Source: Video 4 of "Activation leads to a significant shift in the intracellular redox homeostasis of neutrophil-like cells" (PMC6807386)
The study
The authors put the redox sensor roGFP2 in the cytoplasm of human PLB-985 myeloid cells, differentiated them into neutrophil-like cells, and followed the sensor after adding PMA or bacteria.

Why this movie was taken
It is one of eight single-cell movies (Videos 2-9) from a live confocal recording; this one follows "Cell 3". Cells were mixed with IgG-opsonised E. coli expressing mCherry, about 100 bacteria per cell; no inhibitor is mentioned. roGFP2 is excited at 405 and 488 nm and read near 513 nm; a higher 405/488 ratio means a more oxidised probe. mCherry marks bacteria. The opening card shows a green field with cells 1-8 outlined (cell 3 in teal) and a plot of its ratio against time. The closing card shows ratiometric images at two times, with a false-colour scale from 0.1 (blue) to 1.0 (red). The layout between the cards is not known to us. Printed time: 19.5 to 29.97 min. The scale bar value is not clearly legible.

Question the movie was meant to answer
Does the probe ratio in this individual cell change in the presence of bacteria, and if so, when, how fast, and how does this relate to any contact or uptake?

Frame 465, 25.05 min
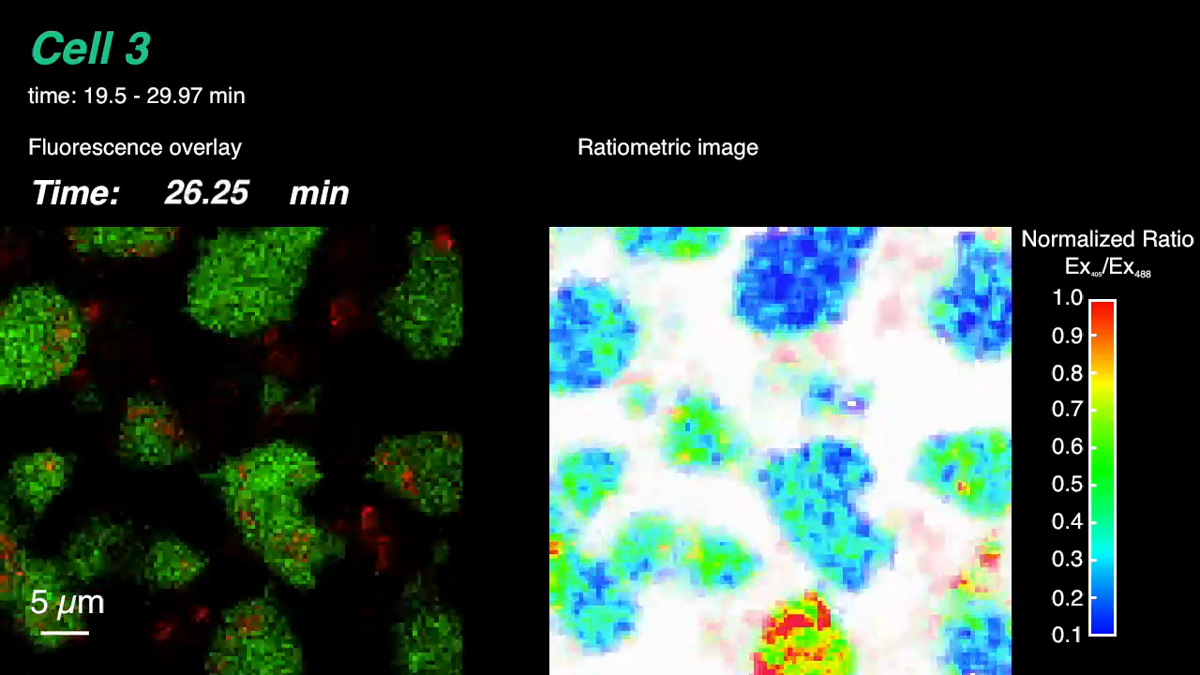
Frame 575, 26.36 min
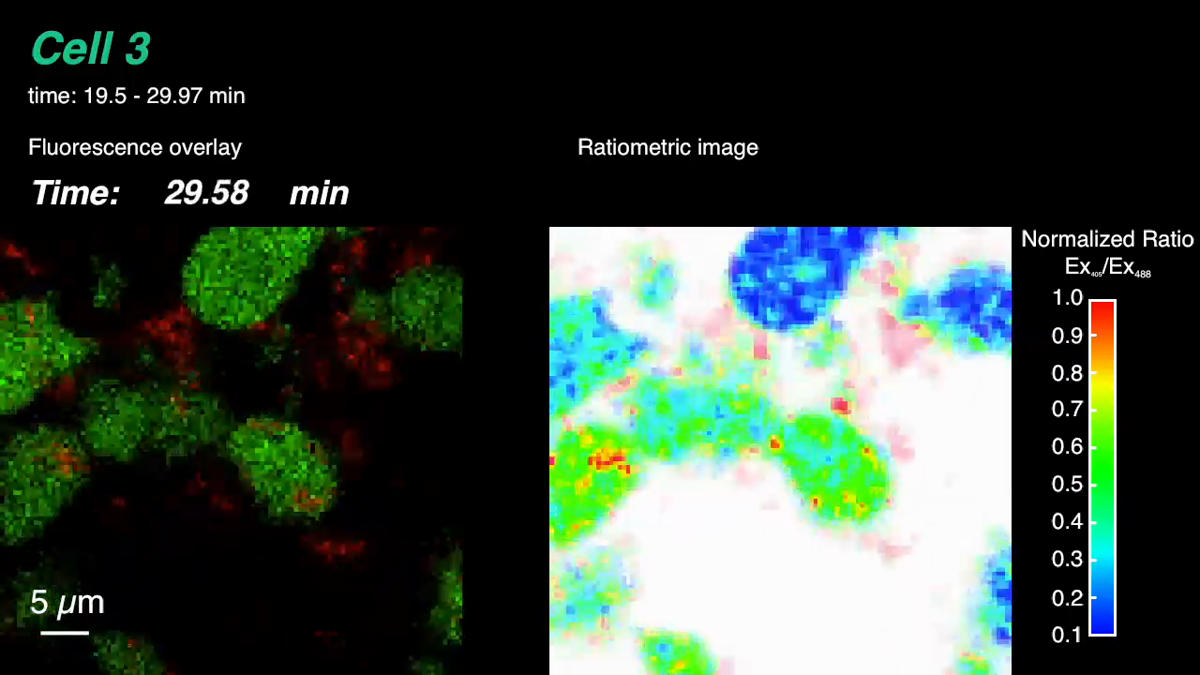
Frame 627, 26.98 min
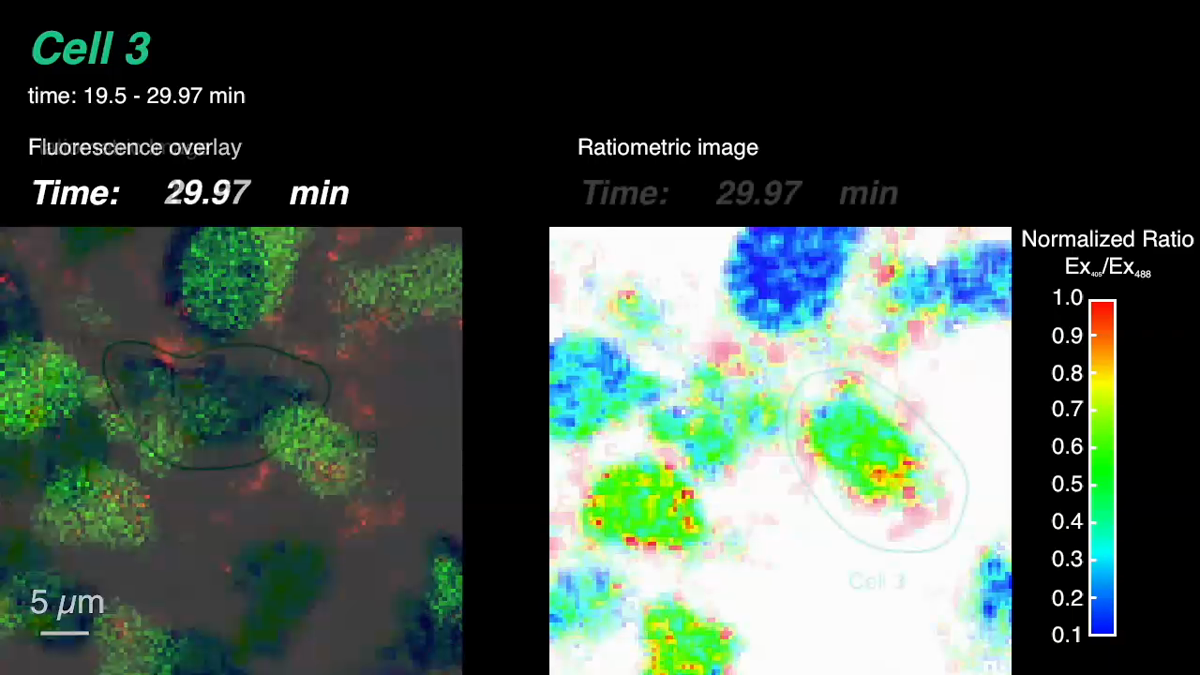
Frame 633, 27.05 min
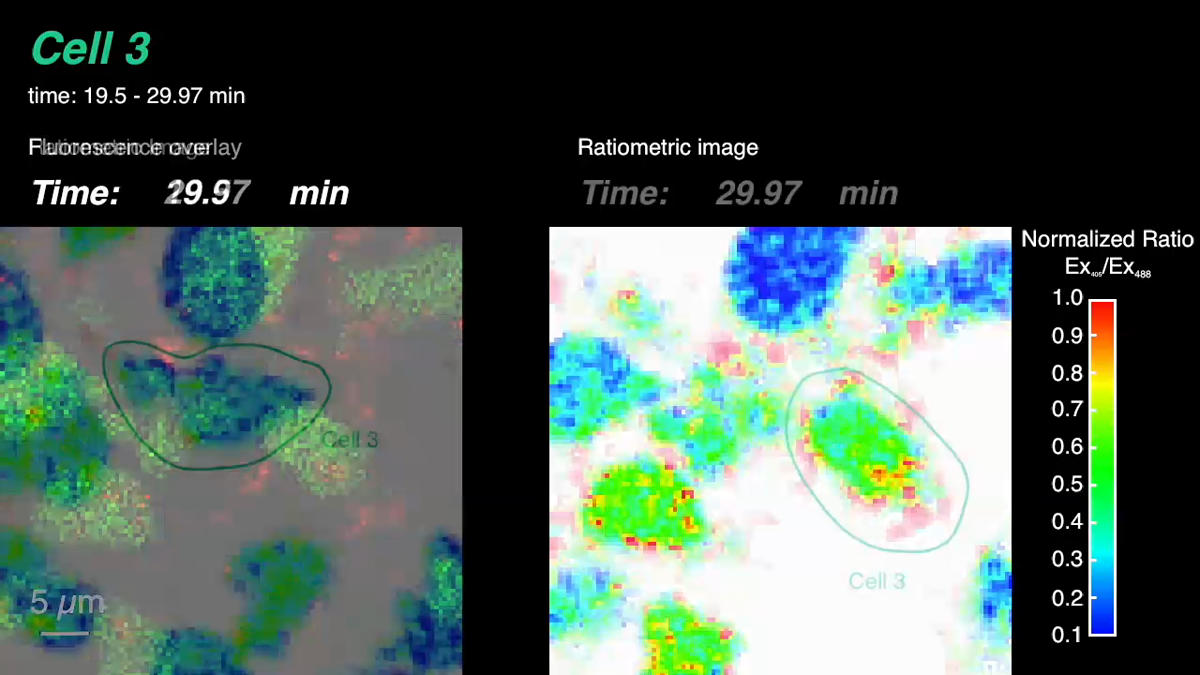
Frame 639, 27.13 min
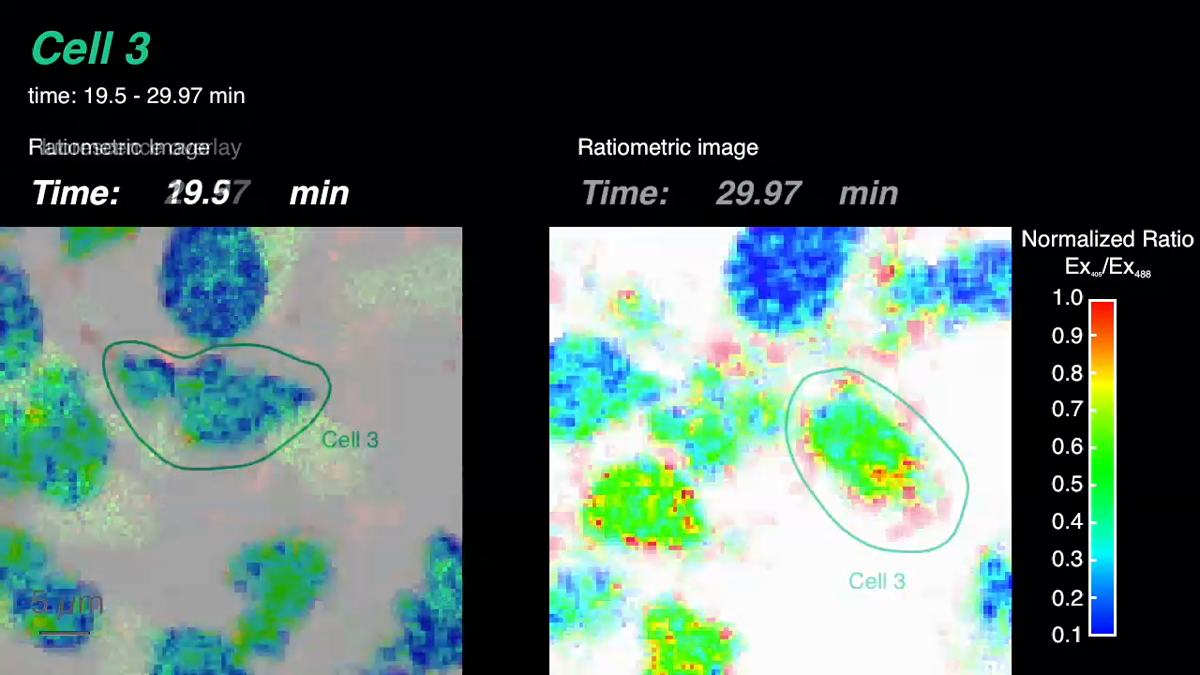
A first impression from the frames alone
Sequence of reaching, contact, retained bacteria and compaction during the ratio rise. Seen: from clock 26.6 to 27.4 min cell 3 extends toward an mCherry cluster. By about 28.1 min a compact patch lies inside that end and remains there to 29.97 min, while the cell shortens into an oval. The ratio lifts from about 27.0-27.3 min, also far from the patch. Known: neutrophil uptake involves actin extension followed by closure and contraction. Inference: this may be one capture event and its response, with uptake overlapping the start of oxidation. If so, either the coupling is very fast, or contact with an already primed cell tips it over. No cup is resolved and coincidence remains possible.

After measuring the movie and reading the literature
Neutrophil-like cell oxidises as it touches bacteria
In one neutrophil-like cell, a redox sensor began to rise at about the time the cell touched a clump of bacteria, about a minute before a bacterial patch was lastingly seen inside its outline; a second cell that could be dated did not show this, and cause was not tested.

What is missing comes first: nothing here tests cause. That needs many cells aligned on contact, z-stacks and a closure marker, none of which these movies offer. Of two cells whose onset could be dated, one (cell 3) begins to oxidise during a prolonged visible contact and one (cell 1) does not.

Neutrophils catch antibody-coated bacteria by pushing the cell surface around them, and an oxidase on that membrane then makes reactive oxygen. The first reader proposed that cell 3 shows one such capture and its response.

Reaching, contact and a lasting patch are visible. The lower-right end meets a red cluster at about 26.8-27.0 min. Red lies against the rim almost continuously from 27.04 to 27.94 min, and inside the outline in nearly every frame from 27.82 min on. Frames after 589 are a frozen hold.

The ratio rise is real. With red-rich pixels removed it goes from 0.29 to 0.52, starting at 26.80 min (26.65-27.00). The two ends agree within error, and an upper neighbour stays at 0.17-0.19. That neighbour carried no visible bacteria, so it excludes bleaching and drift but does not test contact.

Several measurements go against the story. Onset lies at or slightly before sustained contact. A sizeable patch at 26.0-26.6 min came first, and smaller ones from 20.3 min. Area falls, recovers and falls again; the outline was smaller at 24-26 min without oxidation, though tracking is poorest there. One optical slice cannot tell inside from above or below. My slope exceeds the authors' (0.075 against 0.054).

The other movies do not help the claim. Cell 1 ignored a patch at 1.2-2.3 min, started at 7.3 min with only a tiny edge spot, and kept rising with no red inside. Cell 6 barely changed during its contact, held a large red load at 20-22 min with a flat ratio, and gives an onset that moves with the fitting window. Cells 2, 4 and 5 were not testable.

I put engagement as the trigger in this cell at 45%, an earlier or unseen capture at 40%. Because the rise precedes the lasting patch by about a minute, completed uptake of this clump is an unlikely trigger.

The source paper plots this rise (Fig. 4D) and says single cells oxidise once they phagocytise. Related work shows ingested bacteria oxidised within seconds and phagosomal NOX2 increasing only after closure. What remains is a contact-to-onset timing in one cell: an illustration of a known coupling, not a rule.

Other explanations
1. An earlier capture (the 26.0-26.6 min patch, or bacteria out of plane) started the response: about 40%. For: the patch precedes onset; in cell 1 the ratio climbs from 0.36 to 0.48 at 9.5-13 min with 0 px inside, so the trigger can be invisible in the plane. Against: smaller patches from 20.3 min gave no rise for six minutes.
2. Coincidence with asynchronous or neighbour-driven activation: about 12%. For: many cells oxidise at different times in a crowded field. Against: the upper neighbour stays flat, but it carried no visible bacteria, so it controls for bleaching and drift, not for contact.
3. Artefact for the whole rise (bacterial light, bleaching, drift, focus): about 3%. Against: red-excluded and far-end ratios rise and the neighbour is flat. The brief excess at the capturing end (0.514 versus 0.379 at 28.0-28.2 min) may well be bacterial light and is not counted as biology.
Separately, whether the patch lies inside, above or below the cell is undecided.

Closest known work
Nearest: PMC6807386 (source; passages opened): same cell and trace, states that host-probe oxidation follows phagocytosis; gives no contact time. PMC5839695 (passages opened): same cell line, probe inside E. coli, oxidised within seconds of phagocytosis, by a cell that had already taken up another bacterium; measures the bacterium, not the host. PMC7751761 (passages opened): PLB-985 GFP-NOX2 with zymosan; no phagosomal NOX2 increase before sealing, a gain 1 min after closure; no host redox readout. Left as new: only the timing in one cell, host-probe onset against visible contact. Five searches found no paper that does this, but they match titles and abstracts of openly licensed papers only.

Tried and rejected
Nearest-colour reading of the ratio jumped between about 0.43 and 0.62; hue was used instead. Spread of oxidation from the contact site: the end-onset intervals overlap, and the local excess coincides with the patch. Compaction as a marker: not monotonic. Visible bacterial load as a driver: in cell 6 the inside red is 954-1,496 px at 20-22 min while the ratio stays at 0.29-0.30, which speaks against a simple link. Cell 1: patch at 1.2-2.3 min without a rise, a brief rim contact at 6.1 min (264 px) over a minute before onset at 7.3 min [7.2-7.4], and a tiny edge spot at 7.2-7.3 min. Cell 6: fitted onset 7.0, 7.5 or 9.0 min depending on window, and its mask grows by about half near its contact. Cell 5 already rises from its first frames and its track was lost at frame 413. Cells 2 and 4 have no baseline. No many-cell alignment was done.

